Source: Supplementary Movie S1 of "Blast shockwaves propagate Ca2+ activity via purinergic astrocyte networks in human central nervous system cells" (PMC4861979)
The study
The authors grow dissociated human fetal cortex cells (gestational weeks 19-21; mainly neurons and astrocytes) in 96-well plates, expose a well to a blast-like pressure transient with shear from a pneumatic device mounted on the microscope, and image intracellular calcium live. They also compare rat cultures and use laser wounding and drugs.

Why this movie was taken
It is a basic example of a human culture exposed to simulated blast, with no drug mentioned for it. Cells are loaded with the dye Fluo-4 (grey, brighter when free calcium rises); neurons and astrocytes are not separately labelled. Single panel, wide-field fluorescence. In general, images were taken at 0.3-1 Hz, with about 100 s of baseline before the blast; the exact interval and blast frame of this file are not given, and no clock is printed. Scale bar 50 µm.

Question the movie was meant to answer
Does calcium in the cells change after a simulated blast, and if so where, when and in what spatial pattern?

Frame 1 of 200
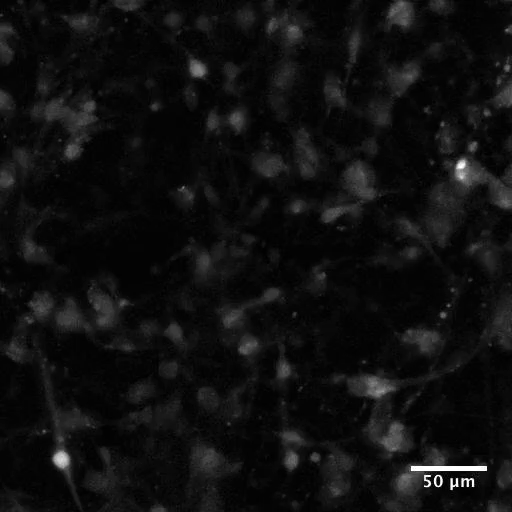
This is a mixed culture of human fetal cortex, in which neurons and astrocytes share a network of fine processes. From other work, resting cells of both kinds hold cytosolic free calcium near 100 nM, pumping it out across the plasma membrane and into the endoplasmic reticulum. Neurons admit calcium mainly through voltage- and glutamate-gated channels. Astrocytes release it from the ER through IP3 receptors, often after ATP or glutamate binds G-protein-coupled receptors, and can pass the signal on through gap junctions and released ATP. The blast will test whether pressure and shear trigger calcium entry or release, and whether any rise stays local, appears everywhere at once or travels from cell to cell.

The culture now looks quiet, presumably in the pre-blast baseline: most somata show only dim Fluo-4 signal, and no group of neighbours is jointly bright. A small round soma with two opposed processes, probably a neuron or an immature bipolar cell, stands out, as does a compact bright spot on a cell in the close-up. Either could reflect high calcium, heavy dye loading or, for the compact spot, a dying cell or debris; one frame cannot tell. Broad, faint cells may be astrocytes, though shape alone does not identify them, and some blur is simply out-of-focus depth.

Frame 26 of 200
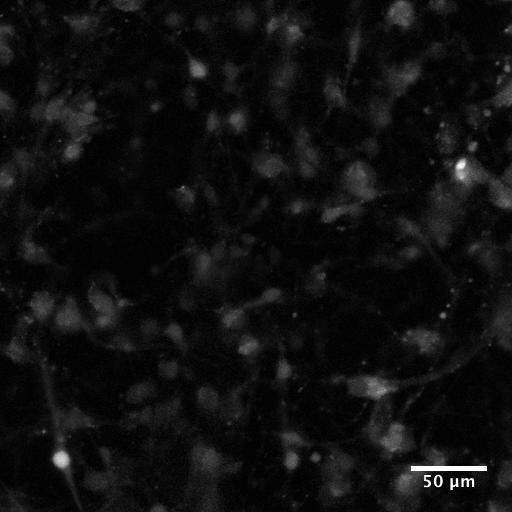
The culture stays at rest: no soma shows a clear calcium rise, and no signal passes between neighbours, so calcium entry and leak are presumably being balanced by extrusion and ER uptake. Over these 25 frames, roughly 25-80 s at the stated imaging rates, the cells keep nearly the same Fluo-4 signal, with differences no larger than frame-to-frame flicker. This fits the pre-blast baseline and suggests that neither illumination nor handling is setting off large, lasting calcium signals. Brief, small neuronal transients could still be missed at this rate.

The bright bipolar cell and the compact bright spot both hold steady, which argues against a passing calcium transient in either. Heavy dye loading, dye trapped in a compartment or chronically high calcium in a sick cell all remain possible. Any later synchronous or spreading rise would therefore stand out against this stable background.

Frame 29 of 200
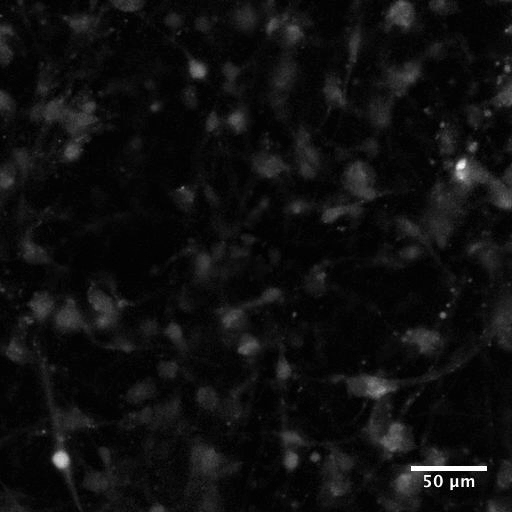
The culture is still at rest, with no calcium response under way. Over these three frames (about 3-10 s at the stated rates), the somata and the faint processes between them keep their Fluo-4 signal to within flicker. The loose cluster of cells and its neighbours in the quieter part of the culture also show no lasting rise.

Calcium waves in other astrocyte cultures commonly travel at roughly 10-20 µm/s, so even a few seconds would carry one past several cells here. None is seen, so no wave of that kind is crossing this field. A strong, synchronous entry of calcium through the plasma membrane, as might follow membrane stretch or widespread channel opening, would brighten many cells within a frame or two, and that is absent as well. The blast has probably not been delivered yet, although a delayed response to one already given cannot be excluded without a time mark.

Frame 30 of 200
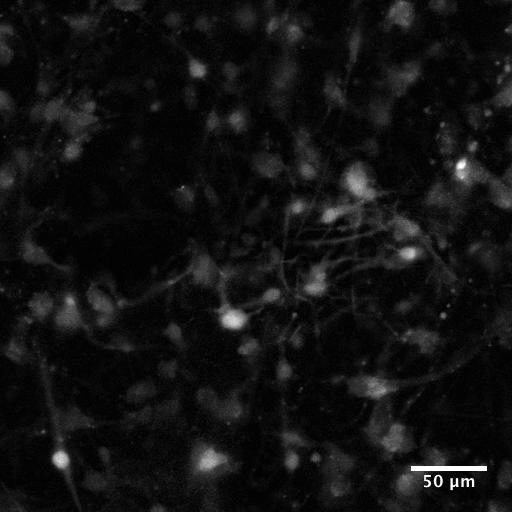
A compact group of central cells has just raised cytosolic calcium together. Within one frame (about 1-3 s), several somata brighten strongly, with the fine processes linking them. Most lie within about 60 µm of a common centre. A separate soma roughly 90 µm from the brightest responder and a few cells on the far side of the network also rise, while most of the culture and the bright bipolar cell hardly change.

No order of recruitment is resolved inside the group. Calcium spreading outward from the middle would need to cover only that radius, about 18 µm/s at the slowest imaging rate, so the start of an astrocyte-like wave is as plausible as neurons firing together through voltage- and glutamate-gated channels. The separate soma is too far out for the same spread, and suggests a second origin or direct mechanical activation.

A small, dim rounded body about 10 µm across, near the left-hand somata, disappears in this same frame. It probably detached or lost its dye, as shear could cause. At the slowest rate this is near 100 s, so the blast has probably just arrived, though a spontaneous network burst remains possible.

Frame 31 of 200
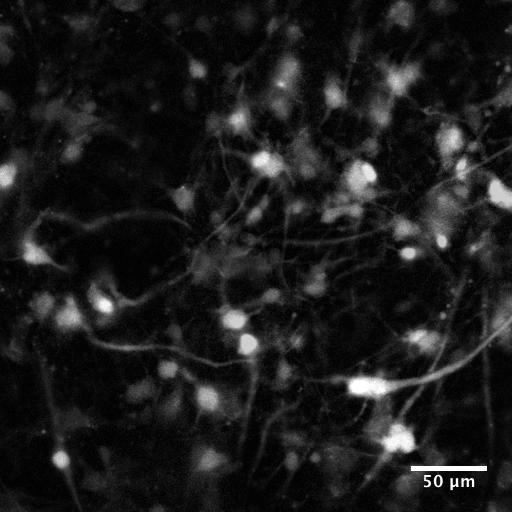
Calcium activation has spread outward: one frame (about 1-3 s) after the central group, a much larger set of cells that surrounds it has risen. The new responders form a broad ring, most of it about 60-140 µm from the centre of the first group, and include an elongated cell with a thick process, a clumped soma below it and several cells in the upper network. Some first responders are already declining, while others are still climbing. Calcium is high along processes of roughly 90-125 µm as well as in somata, so the rise is cell-wide.

A ring of new activation around the old one is what a wave spreading from the centre produces. Its edge has moved about 70-80 µm in one frame. If the 29 quiet frames were the usual 100 s baseline, frames are about 3.4 s apart and the edge moves at about 20-24 µm/s, near the 9-23 µm/s reported for astrocyte waves (PMC5640625); at 1 Hz it would be far faster. This weakens my earlier preference for one neuronal burst. Glia relaying IP3 through gap junctions or ATP would fit, although graded delays after a shared stimulus could look alike. The bipolar cell and upper-left cluster remain unresponsive.

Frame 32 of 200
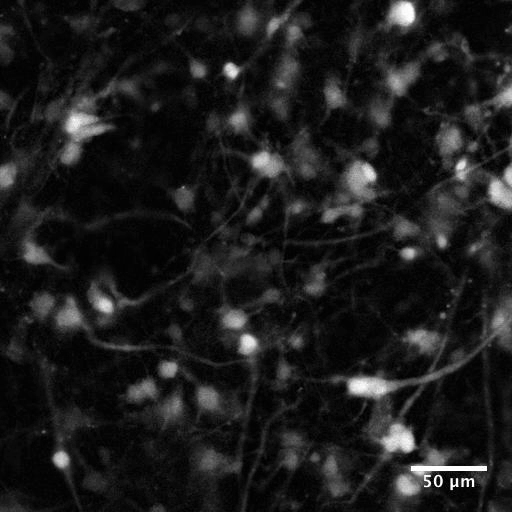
The calcium rise has reached the outer part of the culture while most earlier responders begin to clear theirs, so activation is travelling outward as a wave. The upper-left cluster, quiet until now, rises strongly together with the fine processes above it. Small somata near the upper edge, cells near the lower edge and cells at the right margin join too, most of them about 155-210 µm from the centre where the first group rose. Joint activation of touching cells suggests local coupling, probably gap junctions or released ATP driving IP3-mediated ER release if these are glia, though shared synaptic input is possible.

Centre, surrounding ring and then periphery have now risen in three consecutive frames, with the edge advancing about 70 µm each time. That is about 21 µm/s if the frames are 3.4 s apart, as the length of the quiet baseline suggests. A few cells fire earlier or later than their distance predicts, so extra origins or cell-specific delays probably add to the wave.

The left-hand cell with the curved process dims, consistent with extrusion and ER uptake; the elongated cell's thick process dims too, while its very bright soma falls less. The bipolar cell remains unresponsive, so recruitment is still selective.

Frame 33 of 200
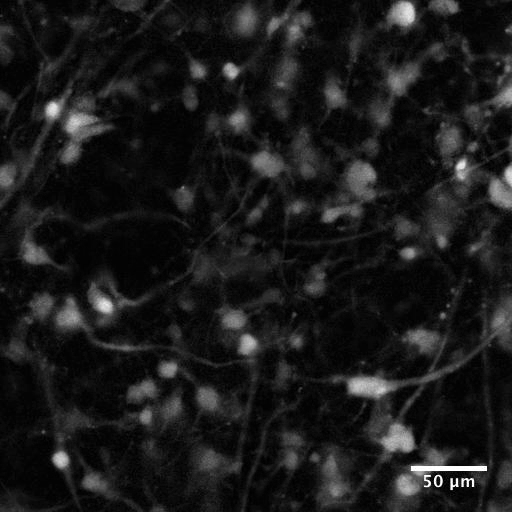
Recruitment is still moving into the culture's margins while calcium falls in nearly all earlier responders. A soma about 20 µm from the upper-left cluster now rises strongly, together with long, aligned processes running past it, one frame after that cluster fired. Other newcomers include a small soma beside the lower-left group, a cell with processes near the bipolar cell, and a cell at the top edge. Their position beyond the cells that rose one frame ago fits the outer edge of the same wave. A short-range relay, probably through released ATP or gap junctions if these are glia, would do this, but intrinsic delays after a shared stimulus could look similar.

The central pair of somata, the elongated thick-process cell and the clump below it each lose about a third of their calcium-dependent signal in this one frame, as extrusion and ER uptake outpace calcium supply. The thick-process cell still looks bright only because its peak was so high. The left-hand soma beside the curved network process hardly falls, so recovery does differ between cells. The bipolar cell stays steady despite an active neighbour, so proximity alone does not ensure recruitment.

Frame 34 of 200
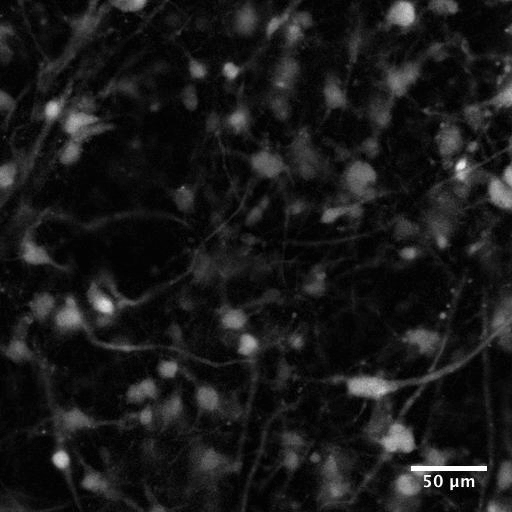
Recruitment continues at the culture's margins but involves fewer new cells, while earlier responders keep clearing calcium. The branched cell about 30 µm from the bipolar cell, only faintly raised one frame ago, now climbs strongly together with its processes. One process reaches toward the small soma that rose in the previous frame, about 47 µm away, and that soma is now slightly dimmer. A second cell, at the left margin, rises too. Covering that gap in one frame would need roughly 14-47 µm/s, so a glial relay through gap junctions or ATP is feasible here, though cell-specific delays remain possible.

Broad, fan-like processes beyond the upper-left cluster also gain calcium, as do cells at the top, left and lower-right edges. Nearly all of these lie farther out than the cells that rose before them, so this is the trailing outer edge of the wave, now leaving the field.

The elongated thick-process cell and several small central somata fade as extrusion and ER uptake exceed supply. The bipolar cell is again unchanged beside an active neighbour.

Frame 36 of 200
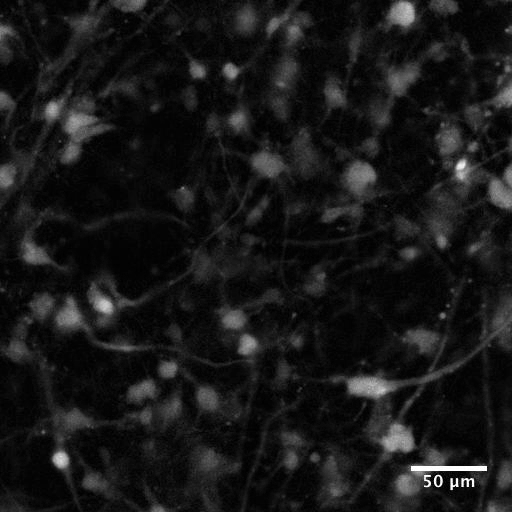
The response is moving from recruitment into recovery: across most of the culture, calcium removal now outpaces supply. Over these two frames (about 2-7 s), the club-shaped central cell and the small soma to its right lose Fluo-4 signal, as do the branched cell near the bipolar cell and the fan-like processes beyond the upper-left cluster. Cells rose within a frame or two but take a median of about three to four frames to lose half their rise, as expected when a brief entry or release is cleared more slowly by plasma-membrane pumps, exchangers and SERCA uptake into the ER. Dye buffering may also slow the decay.

The few newcomers are at the edges of the field, mainly at the far upper left, where one soma brightens modestly. They continue the outward order of recruitment.

The elongated thick-process cell and the clump below it still look brightest, but each has already lost about half its peak rise, so their clearance is ordinary and follows an unusually large rise. Fading cells keep their outlines and some signal, so their decline looks like calcium recovery rather than wholesale dye loss from ruptured membranes.

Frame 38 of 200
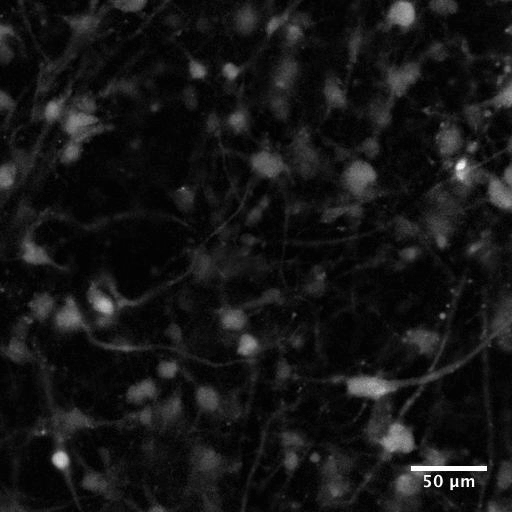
The culture is in recovery: cells keep lowering cytosolic calcium, and no second round of activation appears over these two frames (about 2-7 s). One small structure beside the bipolar cell's process, about 20 µm from the branched cell, does join late: its Fluo-4 signal roughly doubles and then begins to fall. It is at the far edge of the field, so it is probably a last straggler of the outward spread.

The most obvious losses are among the late responders. The upper-left cluster, the soma beside it and the long aligned processes running past them all dim step by step. The elongated thick-process cell and the clump below it dim at a similar pace, while some central cells that rose first have already returned close to rest. Recovery therefore roughly follows the order of recruitment, as expected if each cell had a brief calcium supply followed by its own pump and SERCA clearance.

The curved process of the left-hand cell fades while its soma still holds signal. Thin processes have more membrane per volume, so extrusion probably empties them faster, although their weak signal also drops toward background sooner. The bipolar cell remains steady.

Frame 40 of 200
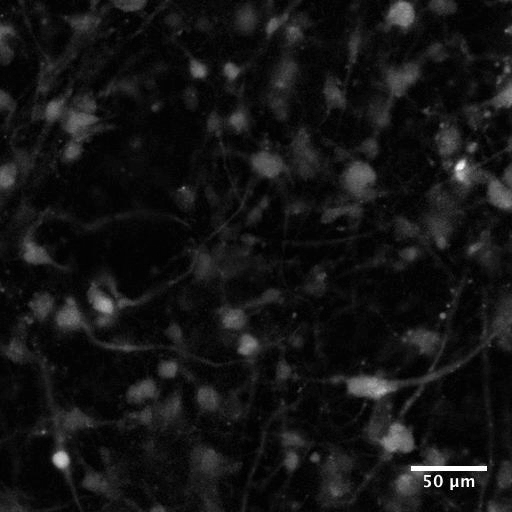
The culture is still recovering: calcium removal continues to exceed supply throughout the responding cells, and none starts a new rise over these two frames (about 2-7 s). The average rise across the field falls from about half of its peak to about a third. The upper-left cluster, the long aligned processes beside it and the left-hand cell's curved process lose Fluo-4 signal, and so do the central pair of somata. The absolute loss per frame is slowly getting smaller, as expected when cytosolic calcium approaches rest and pumps and SERCA work more slowly; release of calcium from cytosolic buffers and the dye may add to the tail.

The elongated thick-process cell and the clump below it keep about 30% of their peak rise, close to the typical cell, so their clearance is not unusually slow. The left-hand soma beside the curved network process is the real laggard, with about half its rise remaining. No second round has followed, which suggests that any ATP or glutamate relay has faded or that responders are temporarily refractory; these frames cannot separate the two.

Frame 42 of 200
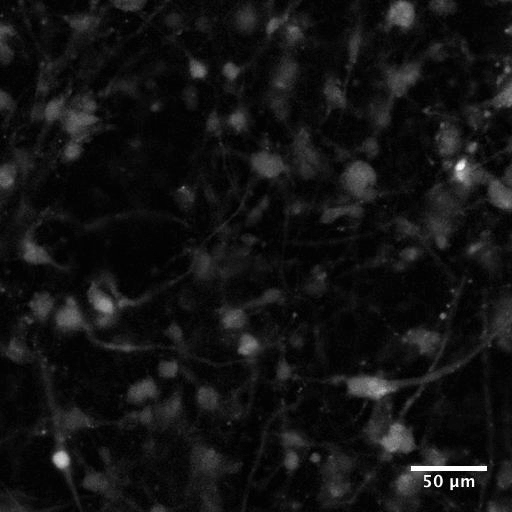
The culture is still clearing calcium, and no cell starts a new rise over these two frames (about 2-7 s). The left-hand cell's curved process and the fine processes around the upper-left cluster fade further, and most responding somata, including the central pair, also lose Fluo-4 signal; the average rise falls from about 36% to 28% of its peak. Removal by pumps, exchangers and SERCA therefore still clearly exceeds supply.

The elongated cell keeps a bright soma and a continuous signal along its thick process, and both decline with the rest of the culture. The process shows no visible break or swelling. By contrast, small bright dots are becoming distinct along the fine, curved processes that link two of the first responders, a small central soma and a soma about 60 µm to its right. The shafts between the dots dim faster than the dots themselves, so these axons or dendrites may be starting to form varicosities; dye held in organelles or boutons could look the same. The separate row of beads on a process farther right was there from the start, so it is not fresh injury.

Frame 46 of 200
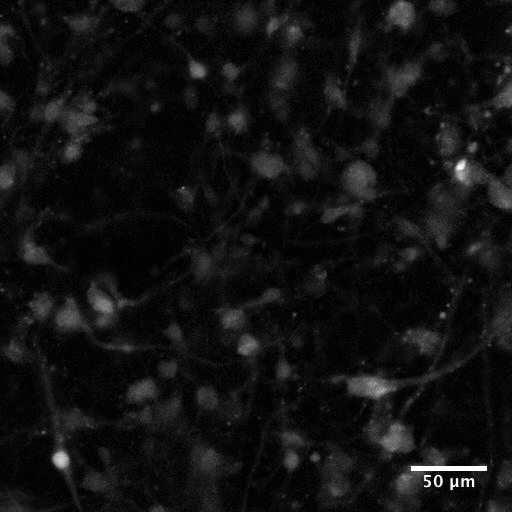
The culture continues its recovery: over these four frames (about 4-13 s) the average calcium rise drops from about 28% to 17% of its peak, and no cell starts a new one. The small soma above the lower-left group loses Fluo-4 signal step by step, and several thin processes, including those leading up into the central network, fade toward background. The central somata, the elongated thick-process cell and the clump below it also keep dimming, so pumps, exchangers and SERCA are still working down a residual load everywhere. The bright bipolar cell holds steady, so uniform bleaching or dye loss is an unlikely cause.

On the fine processes linking two first responders in the central network, a row of beads is now clear where the process was nearly smooth at rest. In cultured neurons, mechanical stress can produce axonal varicosities within seconds, probably through TRPV4 calcium entry that destabilises microtubules (PMC7886671), so shear or the calcium rise may have caused this beading; the movie does not show which. The thick process remains continuous. The response so far looks like one round of activation with cell-specific recovery, not a repeating oscillation.

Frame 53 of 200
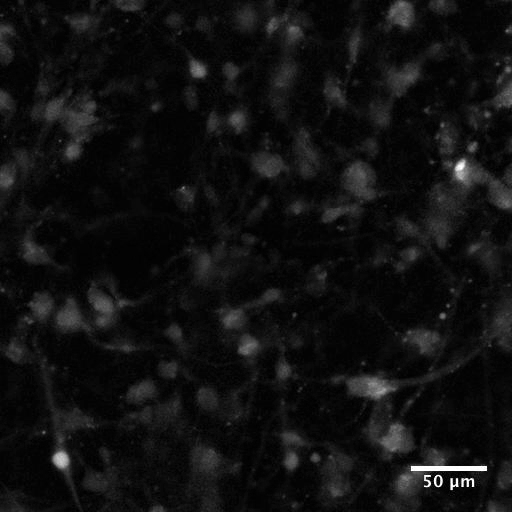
The culture is close to the end of its recovery: over these seven frames (about 7-23 s) no cell starts a new calcium rise, and only a few responders are still visibly clearing calcium. The clearest is the small soma above the lower-left group, which loses Fluo-4 signal gradually until it is hardly brighter than its neighbours. The roughly 50 µm process running from it toward the central network fades with it. Soma and process declining together suggests cell-wide extrusion and SERCA uptake, although slight defocus may add to the loss in the process.

Adjacent larger somata and the bipolar cell hold nearly steady, so this late decline is still cell-specific rather than general bleaching. The elongated thick-process cell dims slightly more but keeps a continuous process, as expected of slow clearance without lysis. With no second round, any ATP or glutamate released earlier is probably now below the level needed to recruit cells, or the cells remain refractory.

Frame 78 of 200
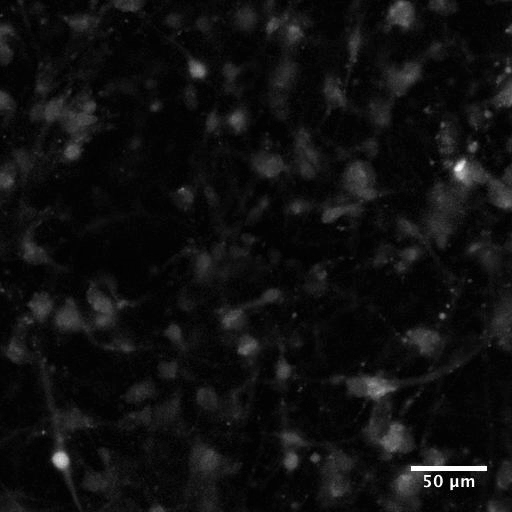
The culture has settled near a steady state: over these 25 frames (about 25-83 s) no cell starts a lasting calcium rise, and the remaining average elevation falls from about 9% to 3% of its peak. A small soma in the lower-left group, one of the slowest to recover, finishes clearing its calcium in the first several frames. The elongated cell's thick process returns to its starting signal, and its soma comes close to it. The bipolar cell holds nearly steady, which argues against strong uniform bleaching.

This longer quiet period strengthens the reading of one round of activation, and makes a merely brief refractory state a weaker explanation for the lack of a second; the trigger or relay has probably ended. Somata keep their outlines, with no visible lysis or secondary calcium overload in this interval. The beads on the fine processes between two of the first responders, however, persist and become a little more distinct although calcium in the somata has recovered. They are therefore more likely a structural change, such as varicosities, than a passing calcium signal. In other neurons, delayed calcium deregulation after injury can take many minutes or hours, so later damage is not excluded.

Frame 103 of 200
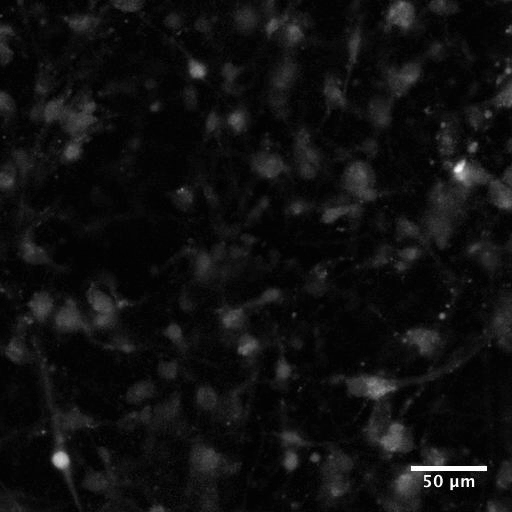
The culture remains in its quiet, post-response state: no cell starts a lasting calcium rise over these 25 frames (about 25-83 s), and the somata hold their Fluo-4 signal to within flicker. Calcium entry and leak are therefore again roughly matched by extrusion and ER uptake, about 73 frames (73-243 s) after the first cells responded. The thin process beside the broad, dim cell on the right varies slightly between frames, with no change that can be tied to calcium.

The elongated thick-process cell and the clump below it have nearly stopped dimming, only slightly above their own starting signal. That small remainder may be a modest lasting calcium elevation or a change in dye; uncalibrated Fluo-4 cannot separate these. The bipolar cell is also unchanged. The beads on the central fine processes persist, so this beading outlasts the calcium rise by minutes. Somata keep their outlines, and apart from the small body lost at the onset of the response, neither secondary overload nor lysis is visible so far.

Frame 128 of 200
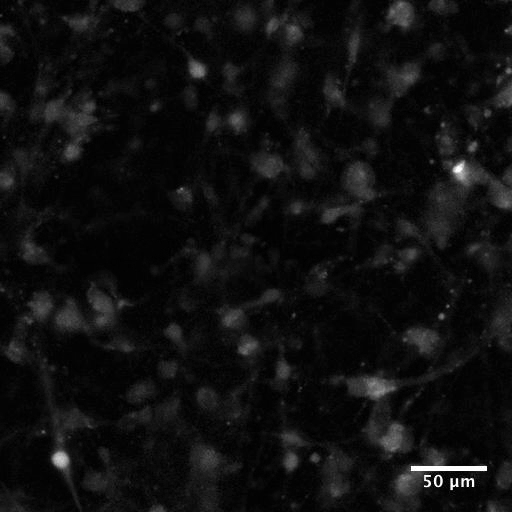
The culture stays at rest after its single round of activation: no cell starts a lasting calcium rise over these 25 frames (about 25-83 s), and the somata, including the elongated thick-process cell and the clump below it, hold their Fluo-4 signal to within flicker. Calcium leak and removal thus remain balanced about 98 frames (98-327 s) after the first responses, with neither a second relay nor a slow climb toward overload.

The somata keep their outlines, and the thick process remains continuous, so no further cell loss is seen. The beads on the fine central processes neither spread nor disappear. Beading of this kind can be a sublethal response to mechanical stress in other neurons, but whether these processes still work cannot be read from this dye.

One caution on the bipolar cell: I read its steadiness as non-recruitment, but if chronically high calcium had left its dye near saturation, a further rise could have been hidden.

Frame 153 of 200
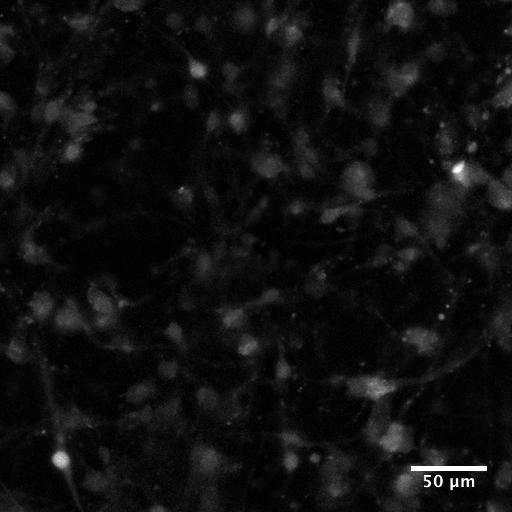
The culture remains in its post-response resting state, except that one thin process below the large round soma in the central network shows a small calcium signal of its own. Its Fluo-4 signal builds over several frames around the middle of this interval, to roughly a fifth of the rise it showed in the main response, and has mostly faded by the end, about 14 frames (14-47 s) later. Nearby somata and other processes do not change, and the fine structure of the rest of the field stays equally sharp, so a focus shift is unlikely. This is probably local activity within an axon or glial process that stays below the level needed to recruit neighbours; the same process was among the first to rise at the start of the response.

No cell body starts a lasting calcium rise over these 25 frames (about 25-83 s), some 123 frames (123-410 s) after the first responses. The elongated thick-process cell, the clump below it and the former responders in the upper-left cluster hold their signal to within flicker. Neither a second wave nor a slow climb toward overload has appeared, so the main transient still looks self-limited within this recording.

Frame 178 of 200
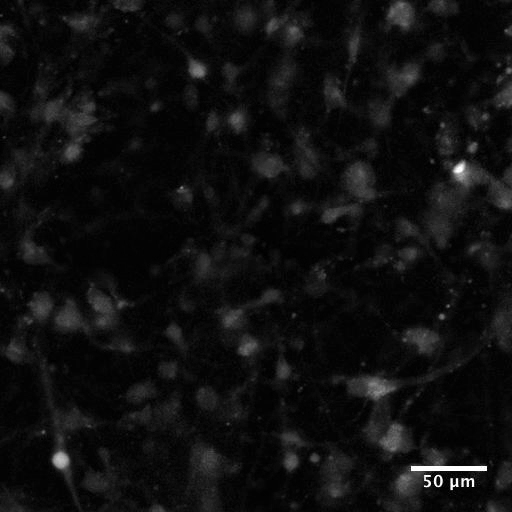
The culture stays in its resting state after the single response: no soma starts a lasting calcium rise over these 25 frames (about 25-83 s), so leak and entry are still matched by extrusion and ER uptake some 148 frames (148-493 s) after the first cells responded. The large round soma and its neighbours, the elongated thick-process cell and the upper-left cluster all hold their Fluo-4 signal to within flicker. The thin process below the large round soma, which carried the small local signal, loses the last of it and stays faint, and no cell body has followed it. That brief rise and fall fits a self-limited calcium event within one process.

The bipolar cell and the compact bright spot show no transient. Such a long, flat signal makes an ongoing transient unlikely in either, but does not separate heavy dye loading from chronically high calcium. Cells that responded keep their dye and outlines, which suggests that most membranes remain sealed, though the beads that persist on some fine processes show that the culture is not structurally unchanged.

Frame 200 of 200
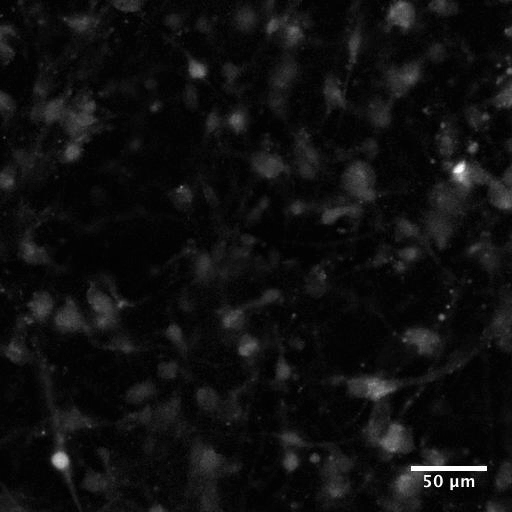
The culture ends the recording at rest: no soma starts a lasting calcium rise over these 22 frames (about 22-73 s), some 170 frames (170-567 s) after the first responses. The thin process below the club-shaped central cell, about 80 µm long in view, gains Fluo-4 signal within a single frame and then fades over the next several, while nearby somata hold steady. It is the process that gave a small signal earlier and that rose with the first responders. The sudden rise, slower decay and absence of change in its surroundings point to a local calcium event, probably in an axon or glial process, that recruits no neighbours.

Overall, the movie shows one selective calcium rise that starts in the centre and spreads outward to the margins over about four frames, then slower, cell-specific recovery. A wave relayed between cells, probably set off by the blast, fits best. Without a blast mark, cell labels or drugs, the trigger, cell types and route (ATP, gap junctions, synapses) remain unproven. Most cells regained calcium balance, but one small body was lost at onset and some fine processes remain beaded.

